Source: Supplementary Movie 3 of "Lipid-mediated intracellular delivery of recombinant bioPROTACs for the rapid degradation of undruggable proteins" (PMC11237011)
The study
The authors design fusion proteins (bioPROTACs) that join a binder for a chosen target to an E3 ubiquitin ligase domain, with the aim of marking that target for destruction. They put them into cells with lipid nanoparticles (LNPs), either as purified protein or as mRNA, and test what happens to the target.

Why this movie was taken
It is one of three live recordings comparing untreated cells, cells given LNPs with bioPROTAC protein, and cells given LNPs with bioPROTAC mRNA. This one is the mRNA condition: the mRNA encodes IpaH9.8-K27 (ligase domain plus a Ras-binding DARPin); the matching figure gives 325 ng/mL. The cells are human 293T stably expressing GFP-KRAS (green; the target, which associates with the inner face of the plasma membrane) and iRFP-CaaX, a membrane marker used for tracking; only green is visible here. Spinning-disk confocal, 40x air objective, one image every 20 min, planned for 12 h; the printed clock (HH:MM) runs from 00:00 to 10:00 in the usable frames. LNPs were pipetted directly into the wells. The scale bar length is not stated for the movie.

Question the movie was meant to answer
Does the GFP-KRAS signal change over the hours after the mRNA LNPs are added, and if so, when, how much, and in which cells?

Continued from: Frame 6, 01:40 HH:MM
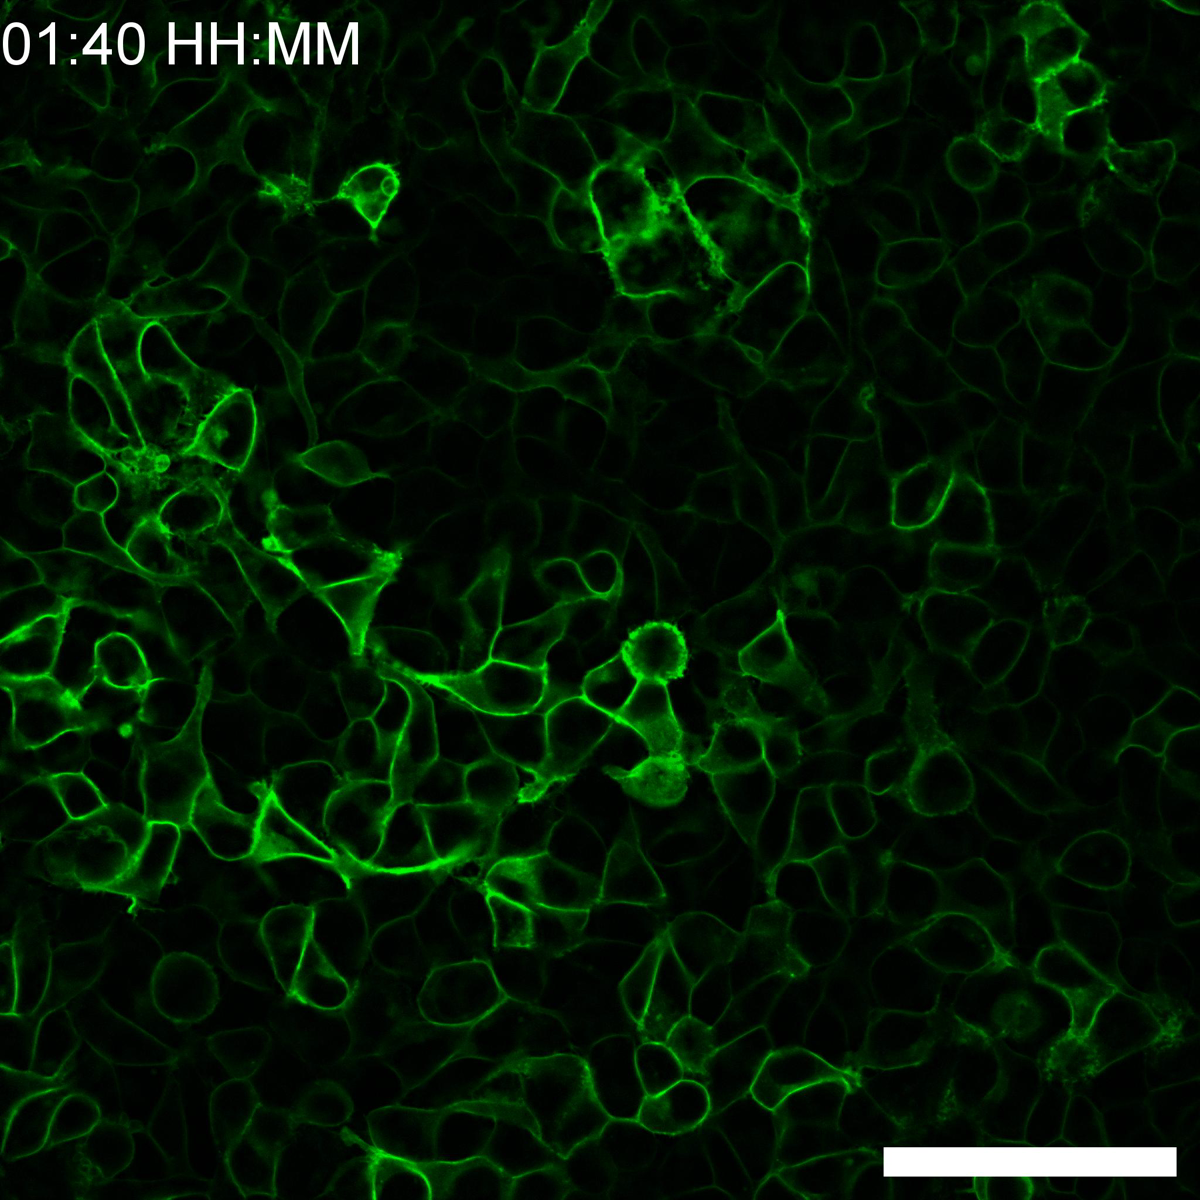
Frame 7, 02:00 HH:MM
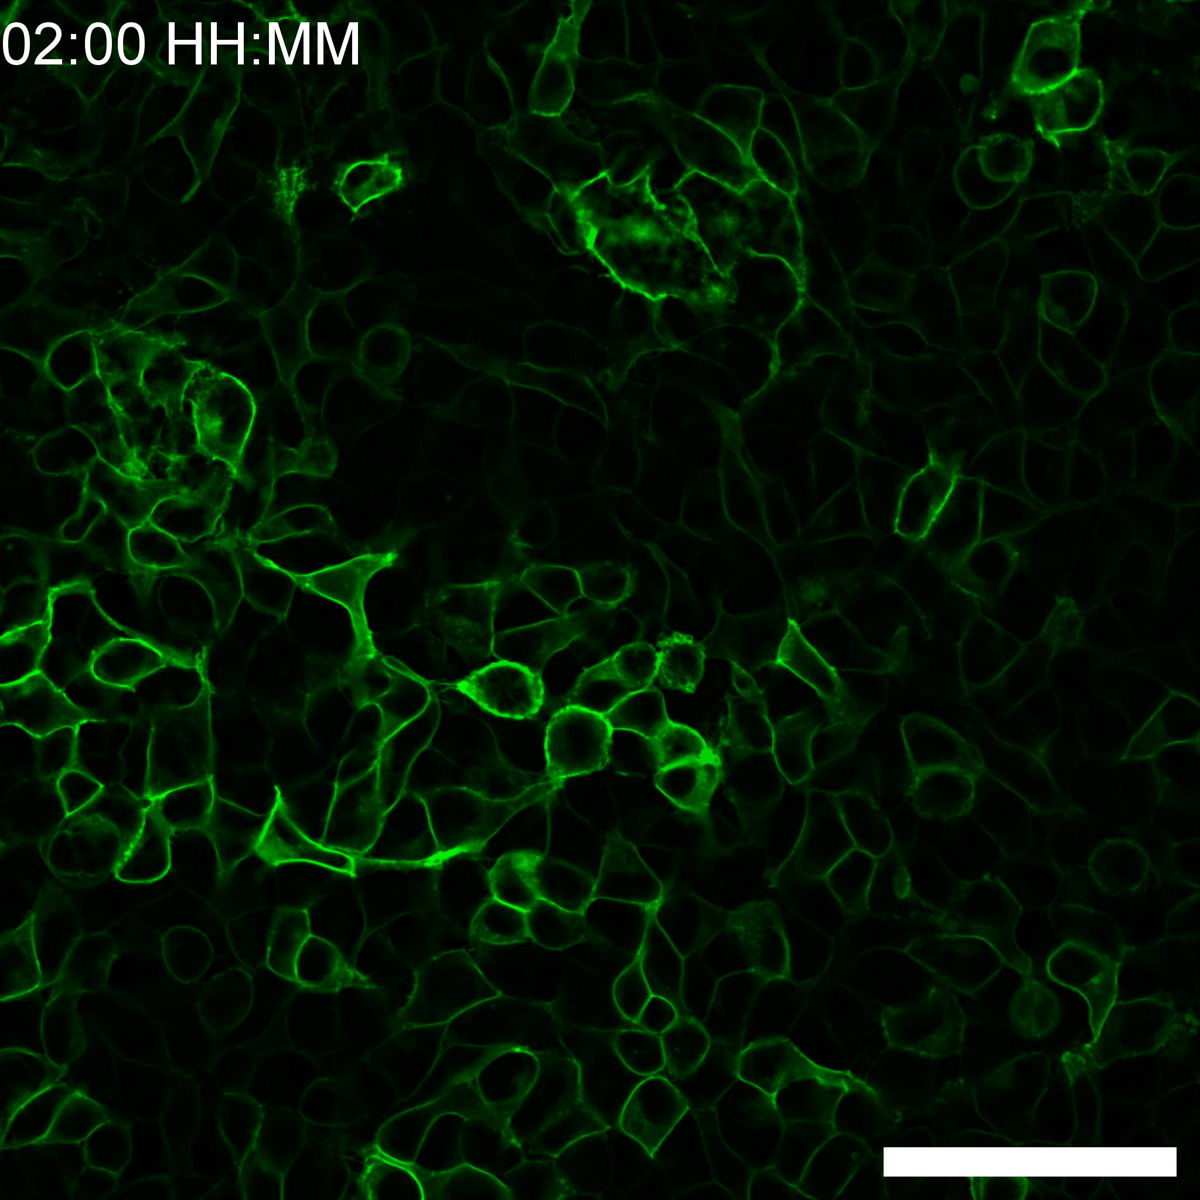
The cells have clearly begun to lose GFP-KRAS at two hours. The signal above background is about 30% below its start, while the companion movie of evidently untreated cells is within about 5% of its own. Regions of weak and strong cells lose the same fraction, about a quarter since 01:00, as expected if ligase is accumulating in most cells at once. Both classes still have membrane outlines because most of the target remains. The left cluster has lost several crisp edges to hazy, ragged membrane, so reshaping adds to the local change there.

In the central cluster, two strongly expressing polygonal cells have rounded up. One is still drawn into a tapered tail toward its neighbours, as if adhesion there has not fully released; both are probably entering mitosis. The earlier spiky ring has given way to a smaller, weaker, ragged ring beside another small round cell, possibly daughters. Just below, the cell whose face was filled with signal now shows outlines divided by a bright boundary, through either division or a change in the membrane plane sampled. At upper right, a strong expresser has also become rounder. The falling KRAS level has not visibly stopped this shape turnover.

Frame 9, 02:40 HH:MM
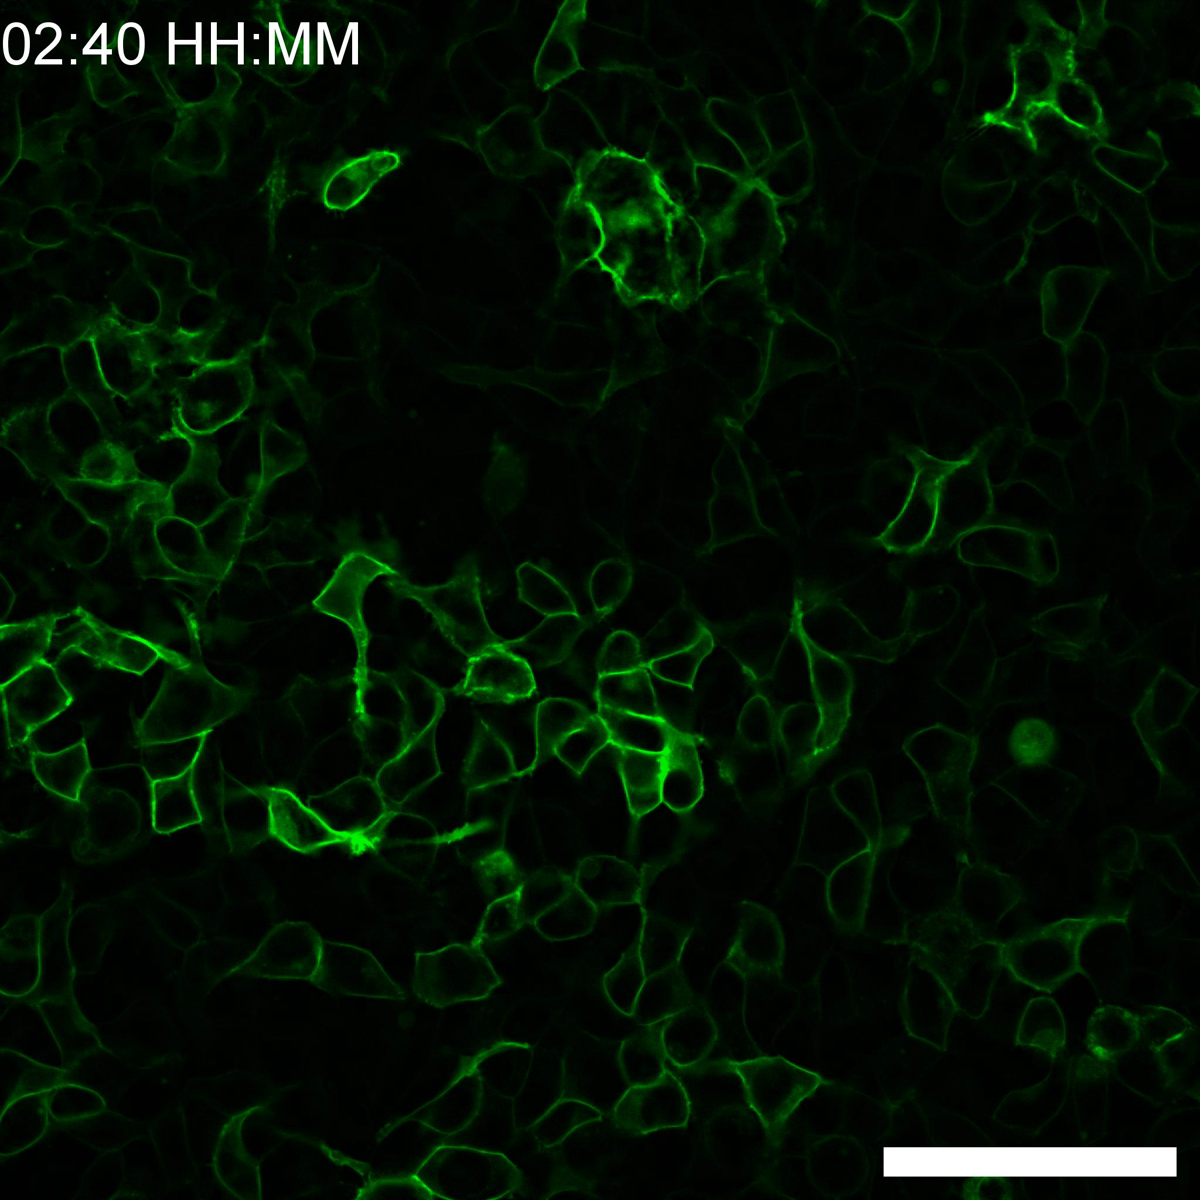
The cells keep losing GFP-KRAS, and nearly half of the field's signal is now gone. Outlines in the upper middle and right look faint or broken and the left cluster is duller, while contacts in the central and lower-left clusters still stand out. That contrast is mostly one of visibility: weak and strong regions have each lost about 40% since 01:00, and the weak ones simply reach background first. Evidently untreated cells in the companion movie hold their signal over the same time, so bleaching is a poor explanation. Ligase is probably outpacing KRAS supply throughout the sheet.

Cell shape cycles continue. The tapered central cell released its tail, became a complete spiky ring, then turned smaller and angular. Its round neighbour gave way to angular outlines; neither shows a clear division. At upper right, strong expressers became ragged, then angular with bright contacts, favouring respreading. At mid-right, a round body filled with GFP signal appeared and brightened; it could be a rounded cell sampled through its cap or a dying, detached cell.

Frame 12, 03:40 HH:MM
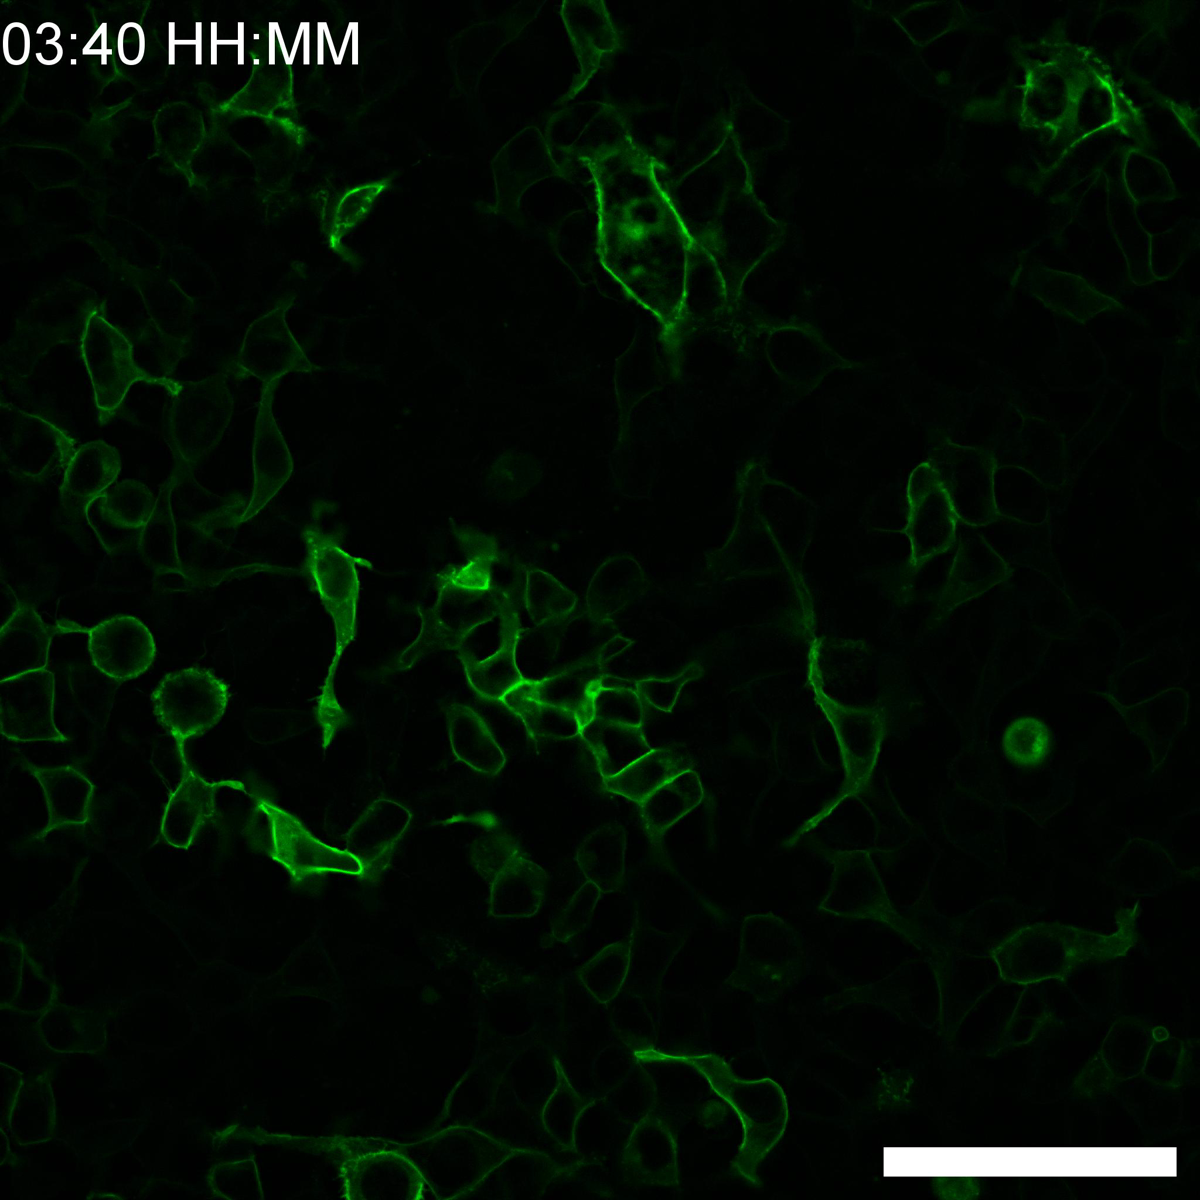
The sheet is now losing GFP-KRAS at its fastest, halving in about an hour and a half, and only about a third of the starting signal is left. Outlines below the central clusters and on the right fade to traces or vanish, and the left cluster thins to fewer outlined cells. Translated ligase is probably removing KRAS faster than cells replace it. The remaining GFP-KRAS still lines membranes, with no general shift into the cytoplasm, which fits loss of protein rather than release from the membrane.

Strong expressers remain visible, including the long-tailed cell, whose weak neighbours have nearly disappeared. Much of this reflects their higher start, because initially bright regions have lost about as large a fraction as dim ones. Individual cells may still differ in LNP uptake or translation. The evidently untreated companion movie stays level over this time, so bleaching does not explain the fall.

Cells still round up: two at left become rings, one spiky and tethered to a neighbour by a thin stalk, probably entering mitosis. The mid-right GFP-filled body remains round and bright without dividing, favouring a dying or detached cell.

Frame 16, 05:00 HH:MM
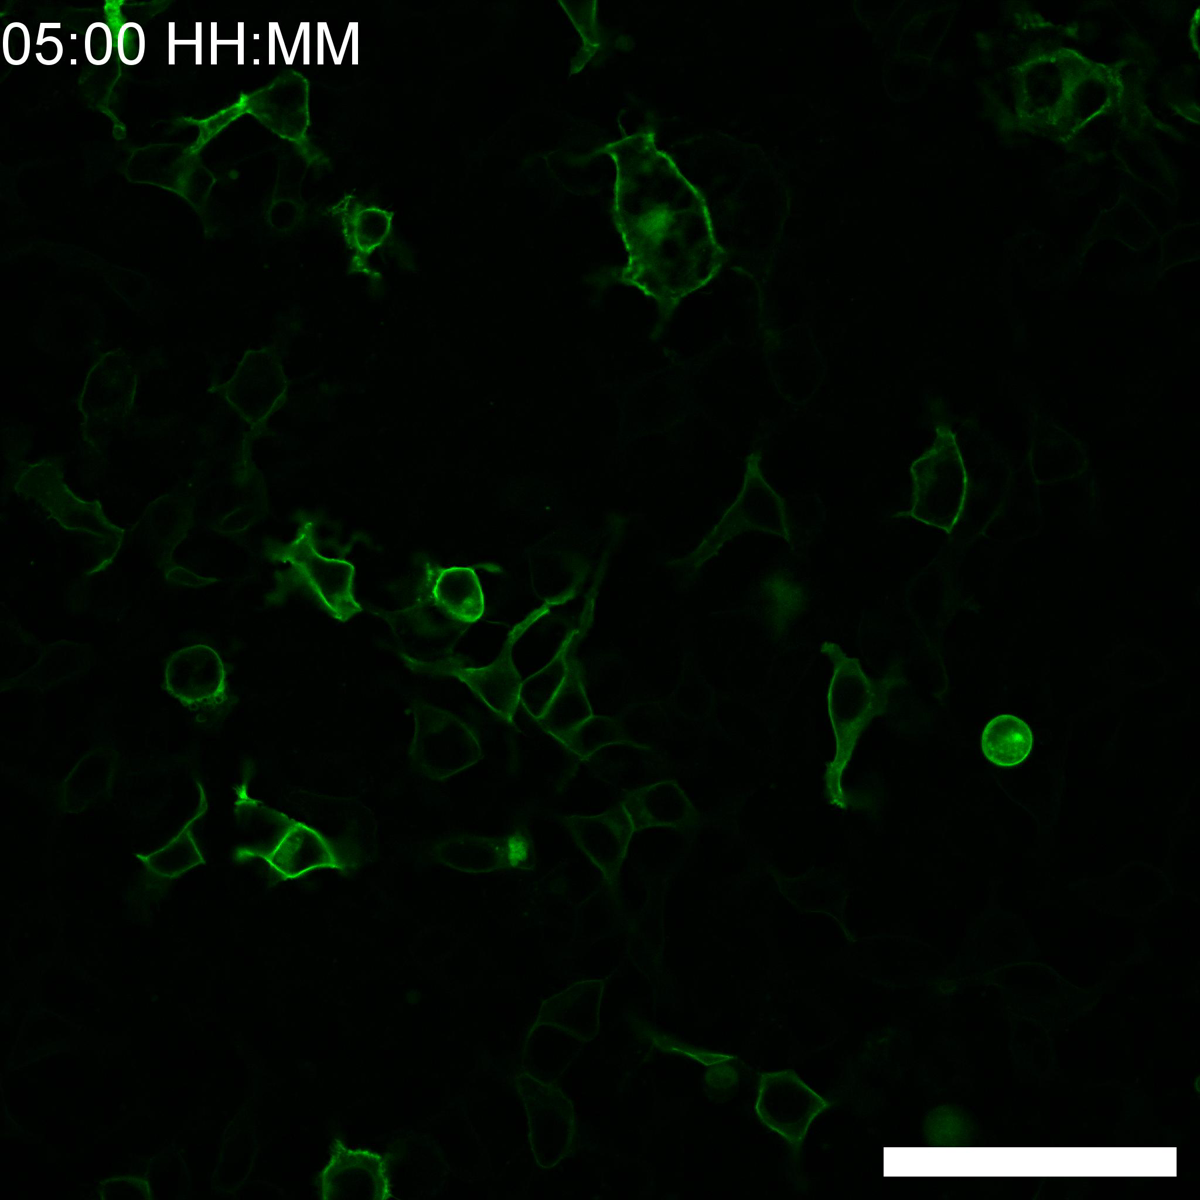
The cells have now lost GFP-KRAS broadly. The field's signal halves again over these 80 minutes, to just under a fifth of its start. Most outlines at left, right and bottom fade almost to background, and the central cluster, still connected, thins to dimmer edges. Ligase is probably removing KRAS faster than cells resupply it. What remains still lines membranes, with no diffuse build-up in the cytoplasm.

The loss is uneven from cell to cell. While the field halves, the large upper-middle cell and the bright lower-left cell each lose about a quarter, and the stretched mid-right cell less still. Because dim and bright regions as a whole have fallen by similar fractions, starting target alone is not a good explanation; these cells probably received or translated less mRNA, or did so later. The round mid-right body stays bright and gains a sharp rim. If it is dying, it may translate little ligase.

Surviving cells still reshape: the left-centre cell retracts its tail, and a bright cell above the central cluster becomes a ring. The spiky left ring shrinks to a ragged, then rounder outline without visible division.

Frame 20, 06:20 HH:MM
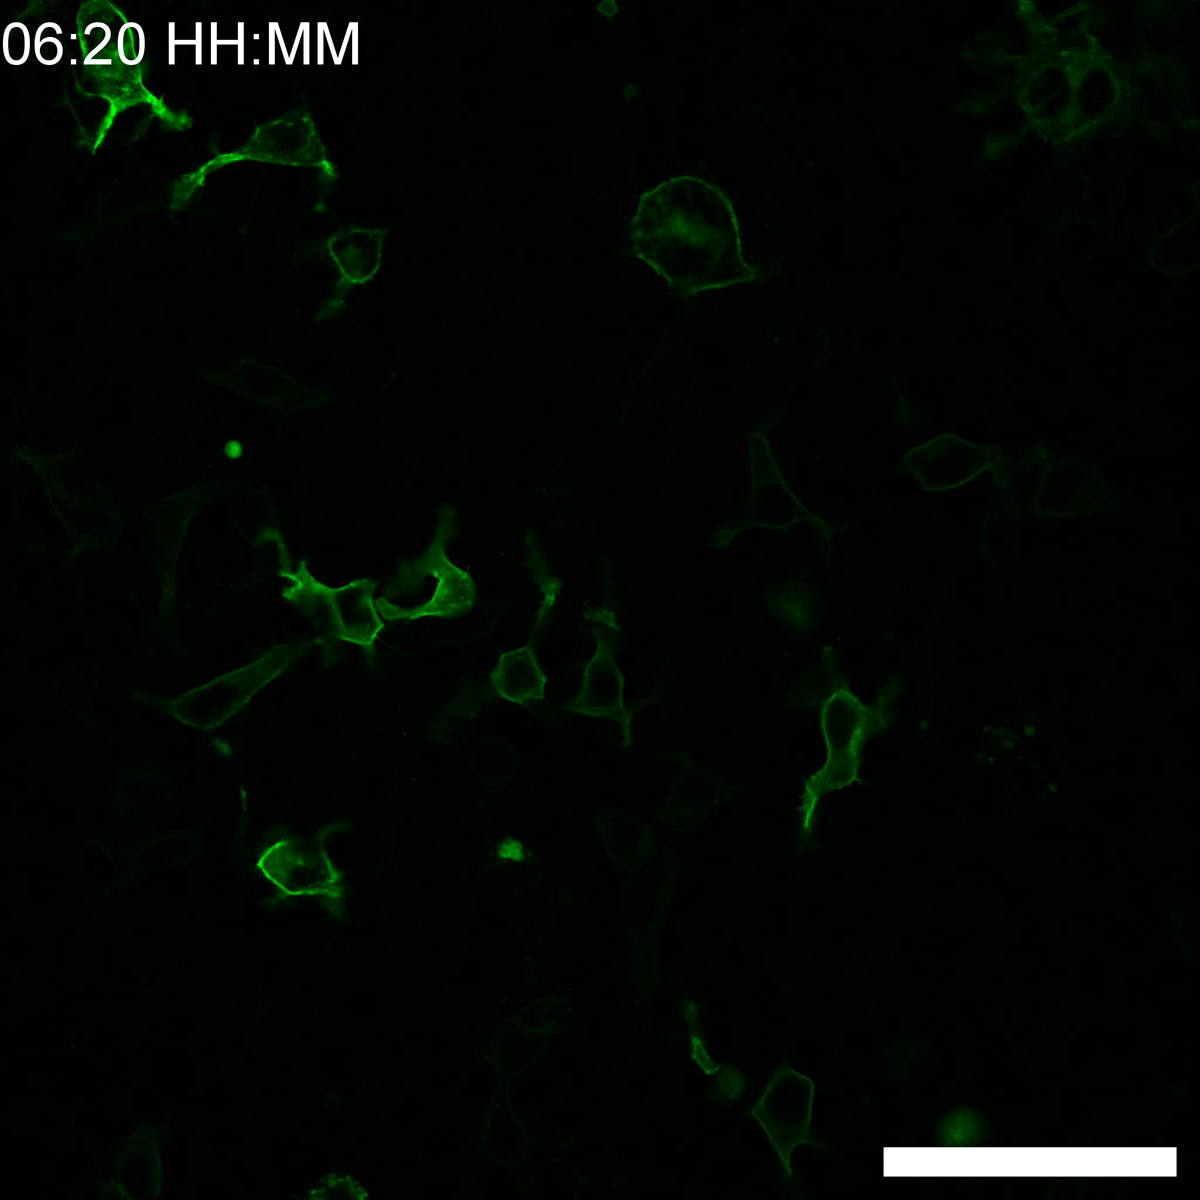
The cells keep losing GFP-KRAS, with about a tenth of the starting signal left, and the central cluster, still a connected network at 05:00, is now a few separate outlines. The decline is gradual: contacts thin frame by frame, and most weak cells at left, right and bottom are nearly undetectable. They have probably lost their target rather than left the sheet, though only the unseen iRFP-CaaX could confirm that. The large upper-middle cell, earlier a holdout, loses about half its signal as it rounds, so its loss is late rather than absent. The left-centre pair, by contrast, loses only about a tenth, and the mid-right cell about as little. The lower-left cell loses about a quarter but stays bright, and a bright cell at the upper-left edge has spread into view. Differences this large between cells under the same illumination fit uneven timing or amount of mRNA delivery and translation.

The mid-right round body broke into small specks between 05:20 and 05:40, supporting a dying cell; its earlier brightness therefore says little about degradation in healthy cells. A small bright sphere at left may be another cell fragment. Both the left ring and the ring above the central cluster respread, without a clear division.

